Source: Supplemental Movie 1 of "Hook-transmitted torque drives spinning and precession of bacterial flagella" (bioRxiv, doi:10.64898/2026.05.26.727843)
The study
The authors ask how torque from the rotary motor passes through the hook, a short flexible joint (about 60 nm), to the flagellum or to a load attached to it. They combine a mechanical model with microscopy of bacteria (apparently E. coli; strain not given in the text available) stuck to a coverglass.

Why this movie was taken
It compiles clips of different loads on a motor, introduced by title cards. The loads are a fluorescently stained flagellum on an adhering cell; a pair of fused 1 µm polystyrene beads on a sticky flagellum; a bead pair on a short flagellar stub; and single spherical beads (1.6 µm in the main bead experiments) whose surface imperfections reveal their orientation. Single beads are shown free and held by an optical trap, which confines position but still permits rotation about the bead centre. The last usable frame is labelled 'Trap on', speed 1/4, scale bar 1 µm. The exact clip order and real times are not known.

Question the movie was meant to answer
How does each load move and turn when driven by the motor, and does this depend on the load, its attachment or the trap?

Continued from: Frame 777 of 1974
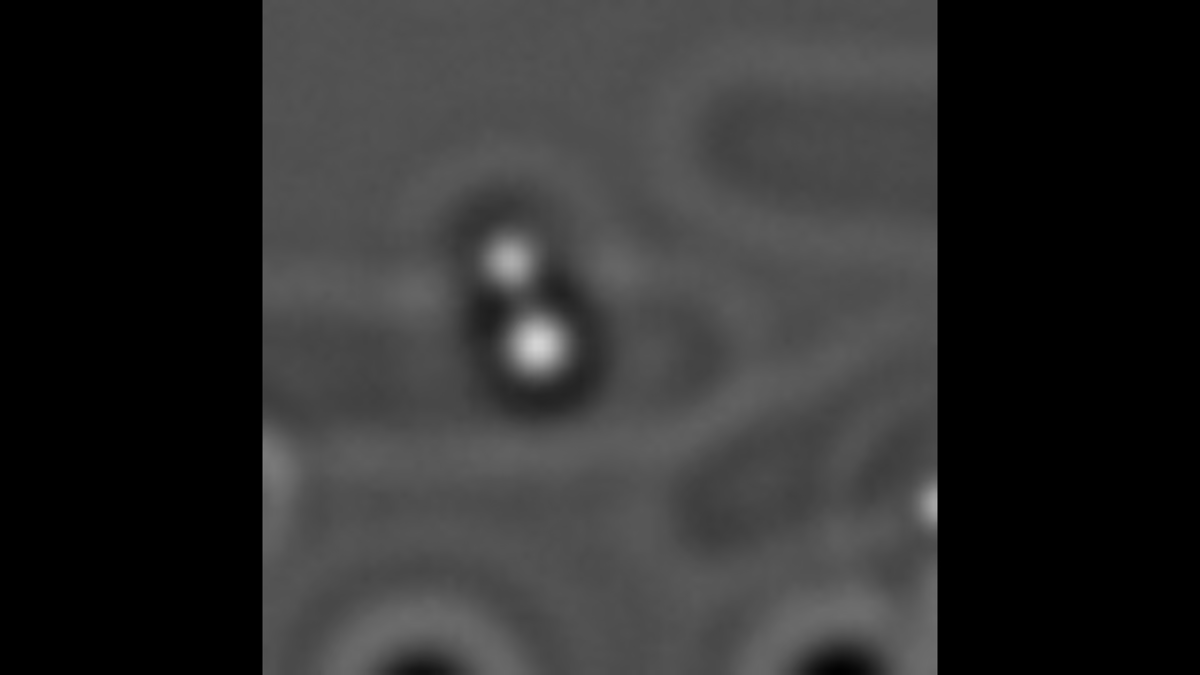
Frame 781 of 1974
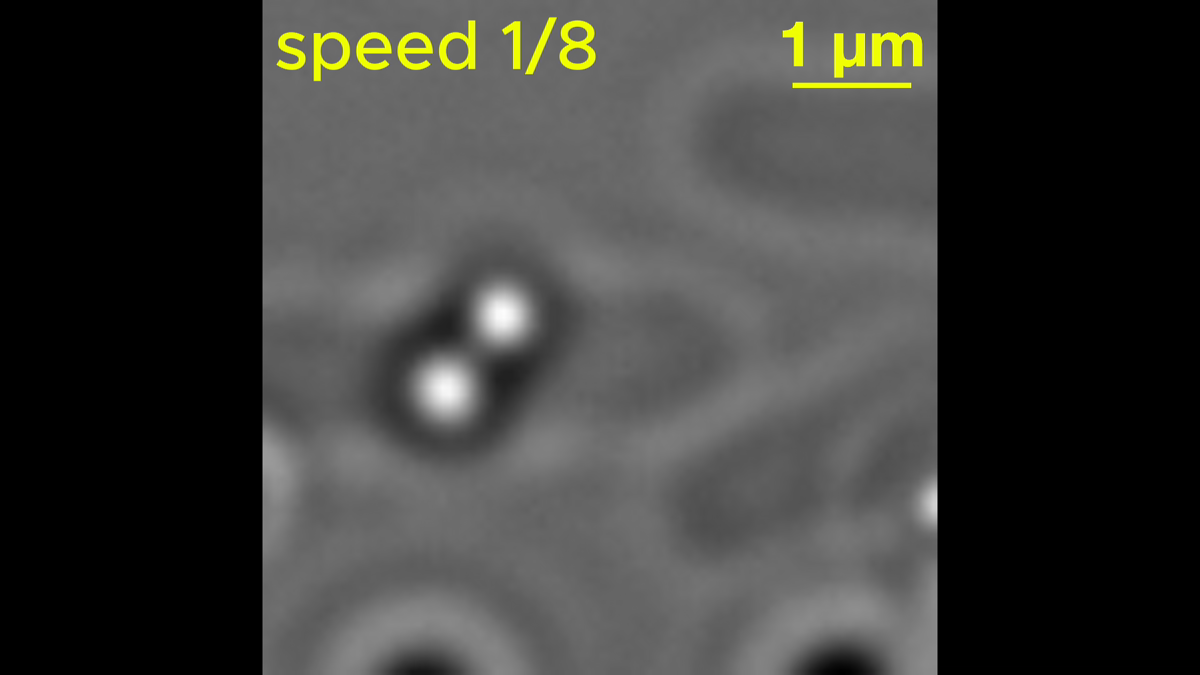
The motor's load has now moved, turning and shifting together: the bead pair's centre moves about 0.6 µm along and across the cell while its long axis swings. The neighbouring cells and the uncovered cell pole stay put, so the load is moving, not the cell body. The pair is therefore not simply pivoting about its own middle; the rotation axis is probably offset from it, with the short stub as the link.

The direction is ambiguous. If the lower bead is still the same one, the axis turned about 55° clockwise; if the beads exchanged places, it turned about 125° counterclockwise. Nothing else in the field shifts as the labels appear, so a fast motor is enough to explain so large a step.

Projected spacing changes little, about 0.75 to 0.8 µm, but the two beads now look almost equal. This favours a height difference over my alternative of unequal beads. A tilted rotation axis could change heights even in a rigid turn, so locking of spin to precession remains untested.

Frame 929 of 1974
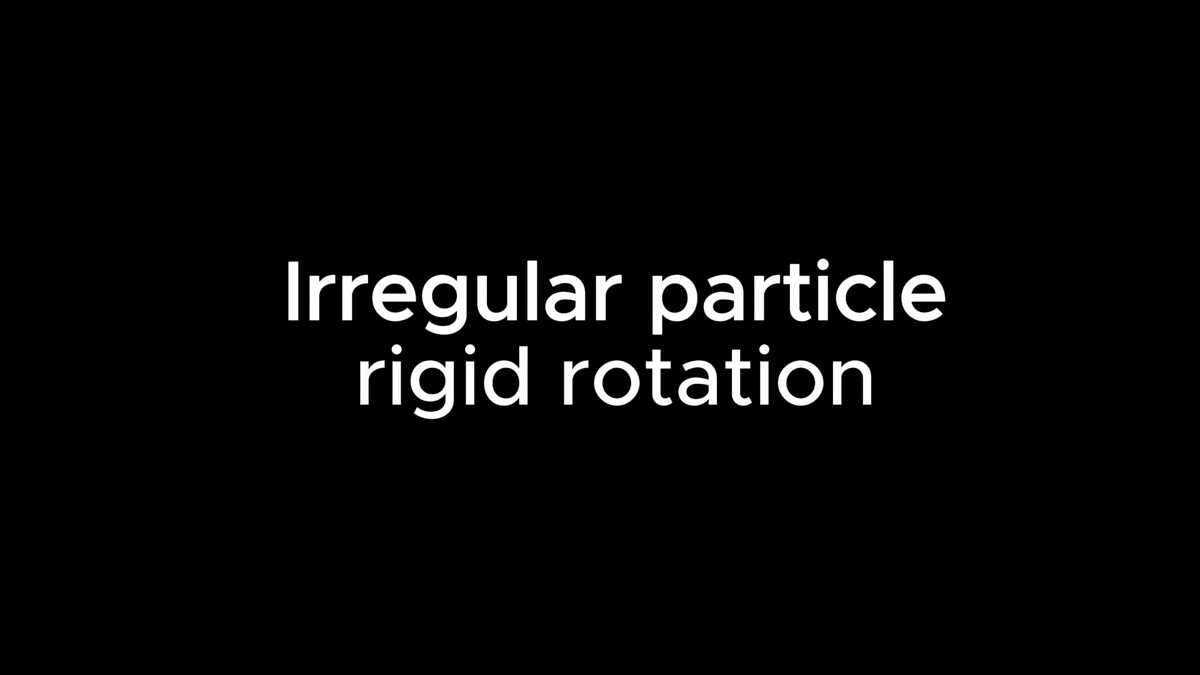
The motor now swings its bead pair as if hook, stub and load were one rigid bent piece, turn after turn. The pair's centre circles a point over the stuck cell at only about 0.4 µm, and its long axis turns with it, holding the angle to the radius within a few degrees of 37° throughout. Steps between views are large; taken the shorter way they give about seven counterclockwise turns, roughly one every 20 frames of this eightfold-slowed clip. The opposite sense would need about four times as many turns, improbable under so heavy a load.

One bead's bright centre fades or vanishes at the same part of the orbit on every turn. This repeatable tilt is what an inclined rotation axis gives without independent spin, and it contrasts with the longer filament, whose pair wobbled many times per orbit.

A stiff hook need not be the cause. In other bead assays a bead held close to the cell by a short stub is blocked by the surface from spinning about the tilted flagellar axis and can turn only about the motor axis (PMC9133114). The pair here lies over the cell, so contact probably does the locking.

This settles the 125° counterclockwise option I left open earlier. The next load, an "irregular particle", is announced as rigid too.

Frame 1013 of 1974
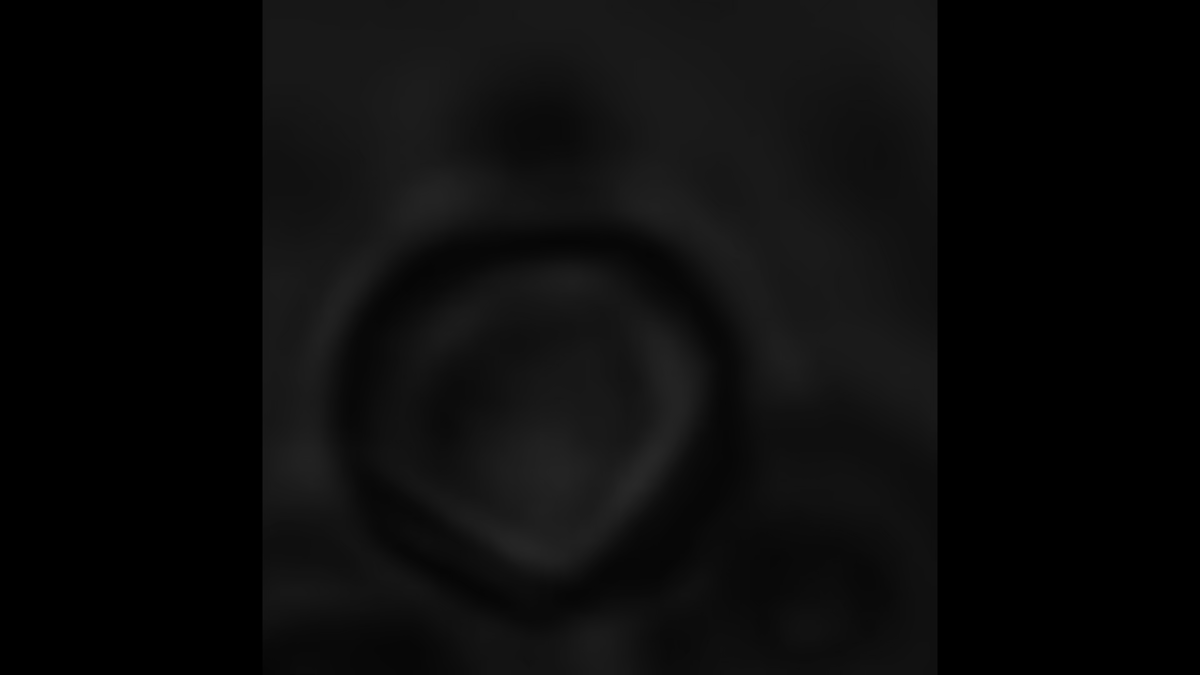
The motor's load is now a single angular particle, but no rotation can be seen yet because only one pose is available while the clip fades in. Neither the cell driving it nor the link is visible. The blurred dark shapes around it are probably adhering cells slightly out of focus, and the one just beyond its flat upper side could be the pole of a cell lying underneath.

The particle's uneven outline makes a useful reporter of torque transmission: it has a pointed corner between two straight edges opposite a broader, rounder side, so its orientation can be read directly. If the bent hook transmits rotation as one rigid piece, as the bead pair on the stub suggested, this corner should keep a fixed angle to the orbital radius and turn exactly once per orbit. A freely flexing hook could let the corner's heading and the orbit run at different rates. Without a scale bar, the particle's size and drag cannot be judged.

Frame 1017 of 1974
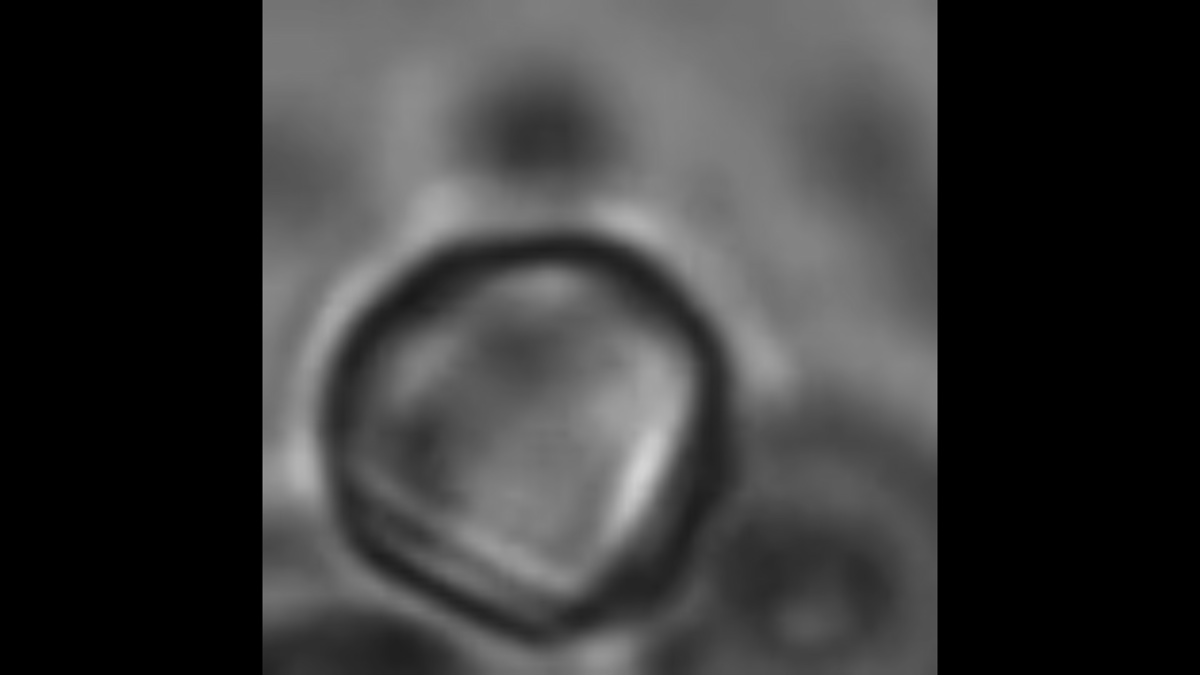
The motor has probably begun to turn its angular load, but only by a few degrees, counterclockwise as viewed. The pointed corner shifts by roughly one-twentieth of the particle's width while the blurred shapes around it, probably cells, stay put, and the particle's centre hardly moves. The flat upper side and both edges at the corner lean the same way.

The edges do not turn equally, however: one beside the corner rotates about 10° while the other barely changes, and the internal bright and dark patches rearrange. This hints that the particle also tilts, as a faceted body on an inclined rotation axis would even in a rigid turn, although the image coming out of its fade makes such edges harder to place. Thermal wobble could produce so small a step, so neither sustained rotation nor locking of the corner to an orbit is shown yet.

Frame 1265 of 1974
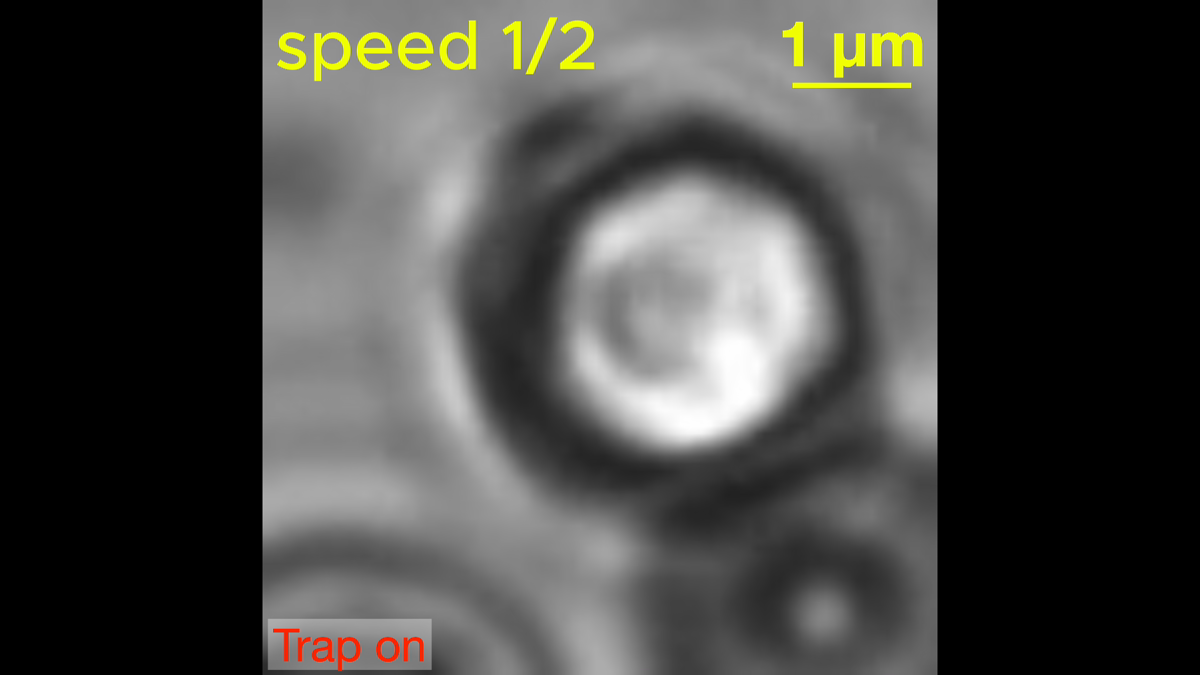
The motor first swings its heavy load bodily, then an optical trap stops that swing while the load goes on cycling through its poses. The scale bar makes the particle about 3.4 µm across, implying roughly ten times the rotational drag of a 1.6 µm bead. While free, its centre circles counterclockwise at about 0.55 µm, a little over five times, once every 27 frames or so. The same outline and internal pattern return at the same place on each circuit, always in the same order. The load thus turns exactly once per orbit, which is rigid rotation.

With the trap on, the wide orbit ends, but the particle's middle still shifts by up to about 0.4 µm and its outline, bright middle and dark patch run through a repeating sequence every 21 frames or so. The poses always follow one order, so the motor is turning the load through full cycles, and a little faster than before. The brighter middle alone is no evidence of this, because neighbouring objects change focus too.

The held position lies about 0.4 to 0.5 µm off the earlier orbit's centre. The hook must therefore flex to let the particle spin in place, so "rigid" describes the load's situation, probably contact with the cell or glass, and not a fixed property of the hook.

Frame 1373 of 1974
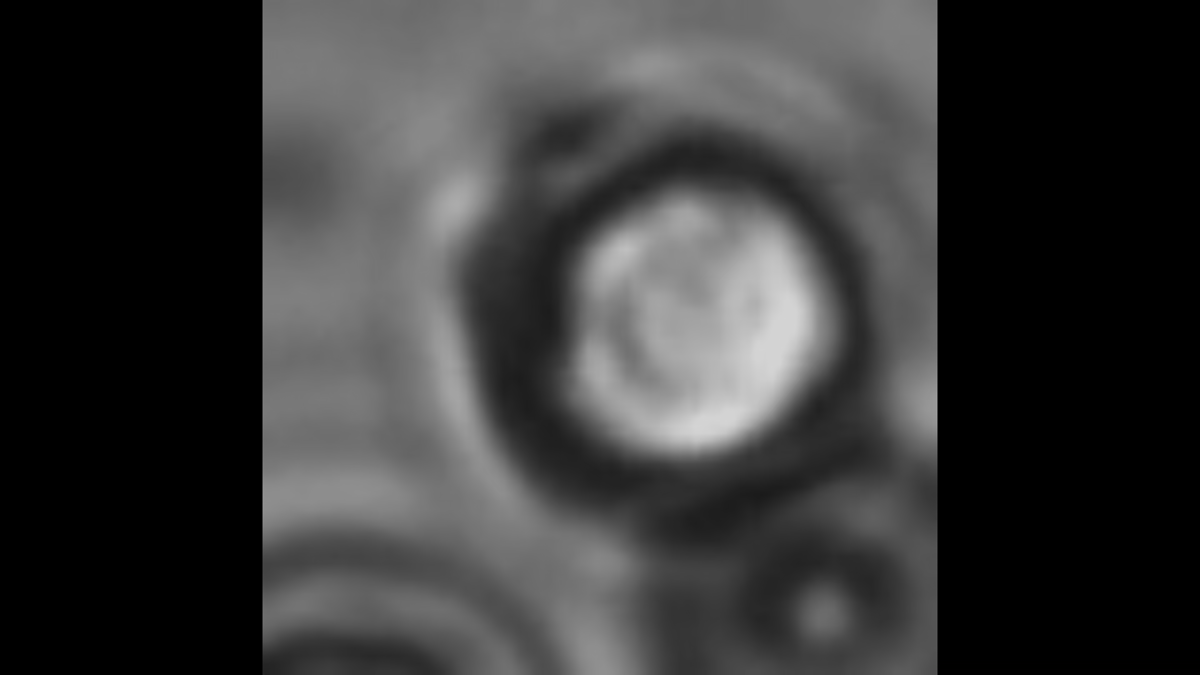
The motor still turns and tilts its angular load in the trap, completing about five more cycles. In each one the particle's middle drifts up to about 0.4 µm toward the neighbouring small ringed object and then returns, much less than its free orbit.

The bright middle first widens as the dark rim thins, then shrinks again, once per cycle, while neighbouring objects keep nearly the same focus. The particle itself must therefore be changing height or tilt. Traps usually hold less firmly along the beam, and an irregular body can shift its balance point as it turns, so both probably contribute.

The same outlines and internal patches come back in the same order about every 21 frames, and the sequence is never run backward. Rocking to and fro would pass through its poses in reverse on the way back, so full turns are the better reading. The sense of the turning is not clear from the patches, which rearrange too much with tilt. A motor spinning the particle through a flexing hook fits best.

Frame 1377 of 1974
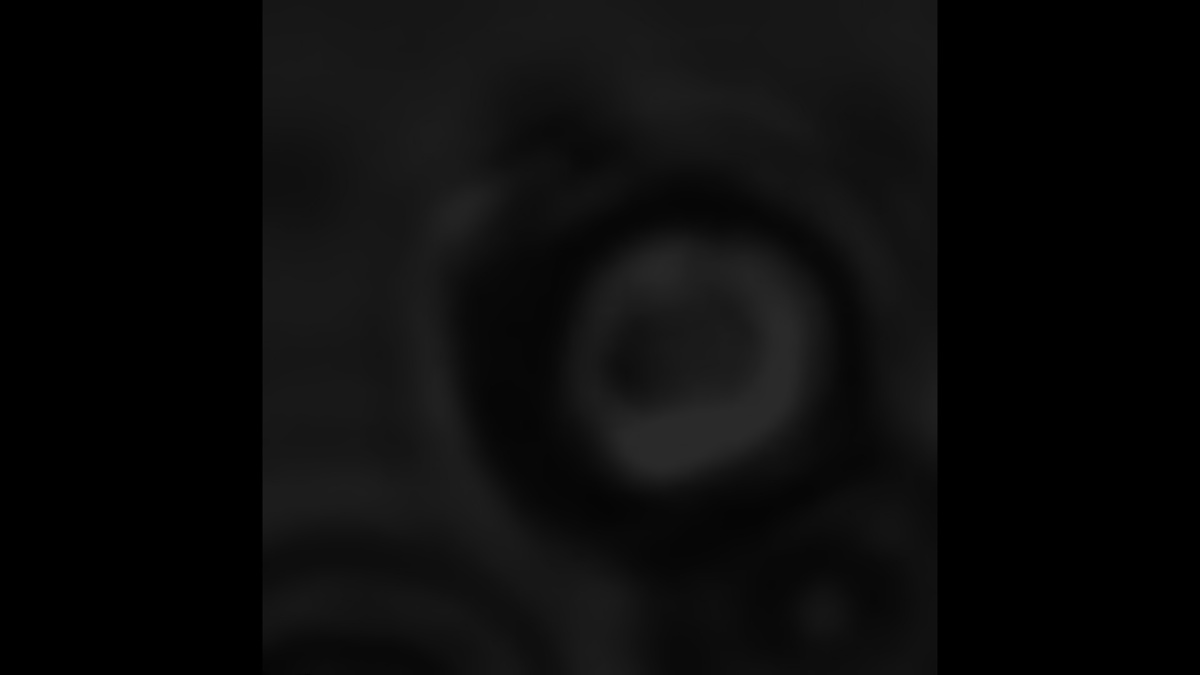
The motor's trapped load is still moving as the clip ends: the angular particle shifts about 0.3 µm toward the small ringed object, which itself stays put. This supports loose confinement and a link through the hook that still lets the load move within the trap.

The particle tilts or turns as it does so. Its bright middle shrinks to a ring around a dark patch lying toward the left, and a straight lower edge ends in a blunt corner where the middle had looked rounder. The neighbouring object keeps its focus, so a shift of the whole image plane is unlikely, although the deep fade makes fine internal detail unreliable.

The rounder, evenly bright middle has given way to this small ring in earlier cycles too, so this is the next step of the same turn and needs no pause, burst or cut to explain it. The dark patch beyond the upper left stays behind as the particle moves away, suggesting a separate adhering object, possibly a cell.

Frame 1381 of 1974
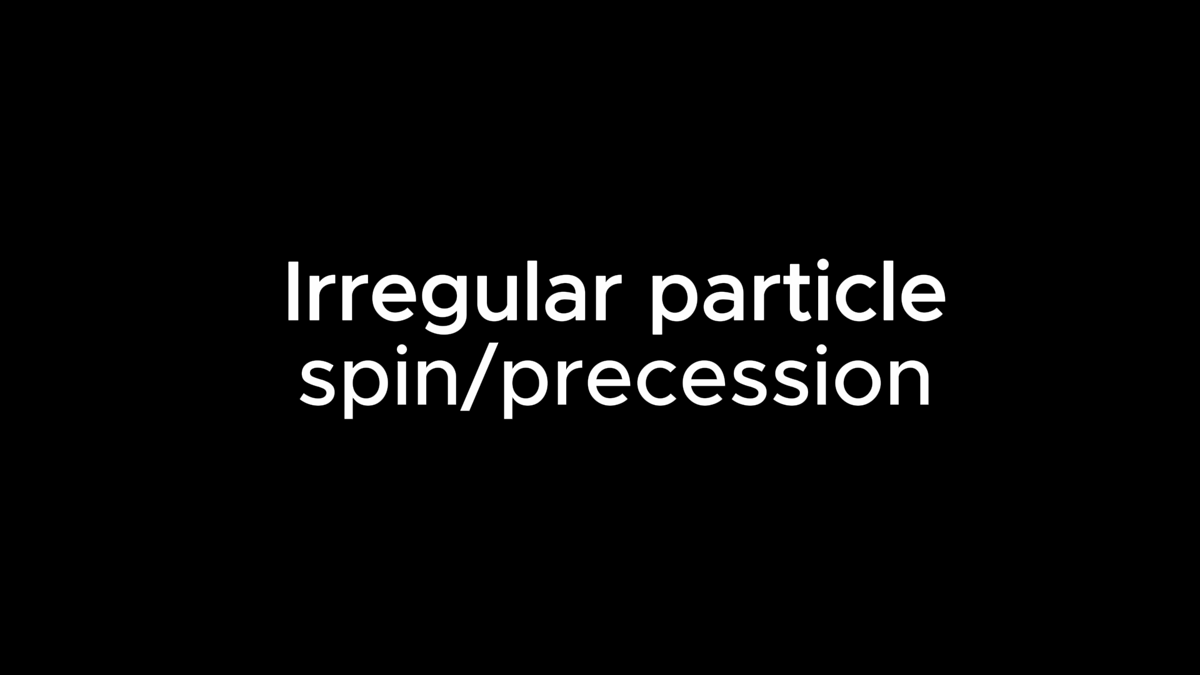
No motor or load is visible now: the trapped-particle clip has ended and a title announces "Irregular particle spin/precession". The authors therefore assign this motion to the same broad class of load they had just called rigid. If so, an uneven shape alone does not set how the hook passes on torque; attachment, link length, drag or the hook's own stiffness probably matters too.

The two modes ask different things of the hook. From structural work, its wall is built of 11 FlgE protofilaments, which are shorter inside a bend and longer outside it. In rigid rotation the bend turns with the hook, so each strand can keep its length. If the load spins relative to its precession, each strand must lengthen and shorten cyclically, as in a universal joint.

The test will be whether the particle's features change their angle to the orbital radius. Whether this is the same particle is unknown.

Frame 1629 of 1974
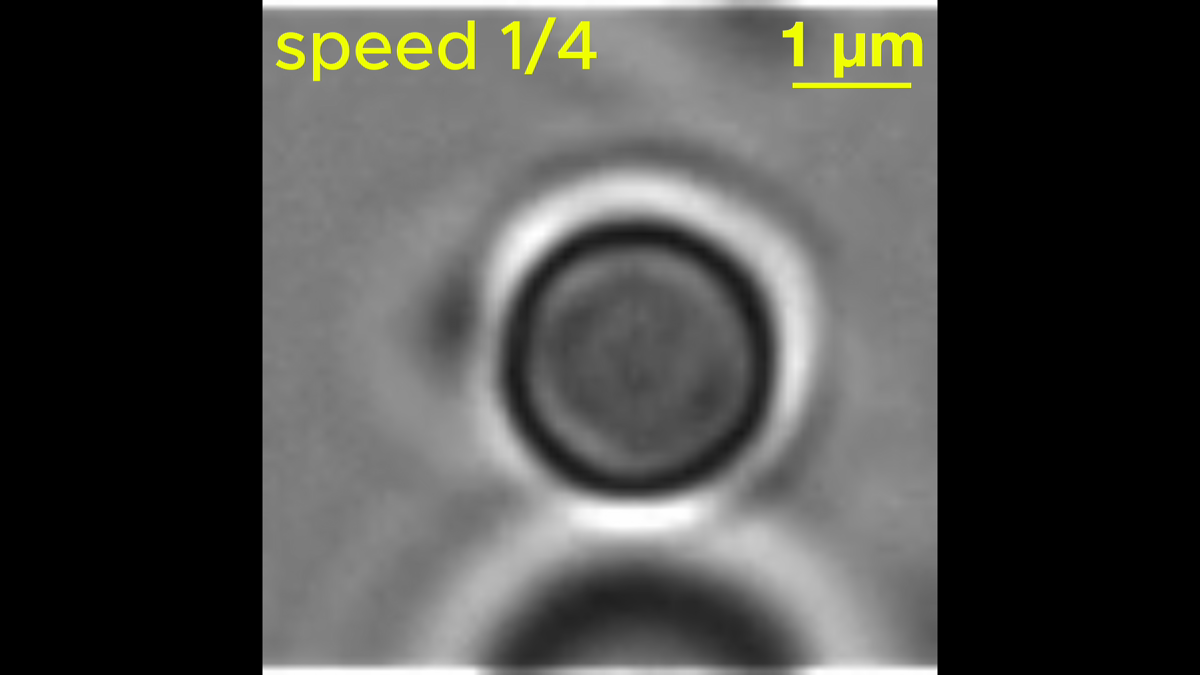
The motor now carries an angular particle around an orbit about 0.8 µm in radius, while the particle also wobbles and changes tilt. Its centre goes counterclockwise as viewed, in steps small enough to follow, and completes nearly three circuits, one every 60 frames or so. At about 2.3 µm across, the particle is smaller than the earlier 3.4 µm load, so it is probably a different one.

The path is not a clean circle. The centre swings in and out and at times almost halts before moving on, giving small loops about three times per orbit. A rigid bent hook would carry the load on a closed circle, repeated each turn, so the loops point to a second, faster rotation: the particle spins about the link's axis while that axis precesses. The hook is probably flexing as it turns to allow both, though wobble of the attachment could contribute.

The thickness of its dark rim and the brightness of its centre change round the orbit, and much the same look returns when the centre revisits the same spot, while the large neighbouring object keeps its focus. The particle therefore changes height as it goes round, and its changing appearance alone would not prove spin.

The dark patches uncovered at opposite sides may be the two ends of one cell beneath.

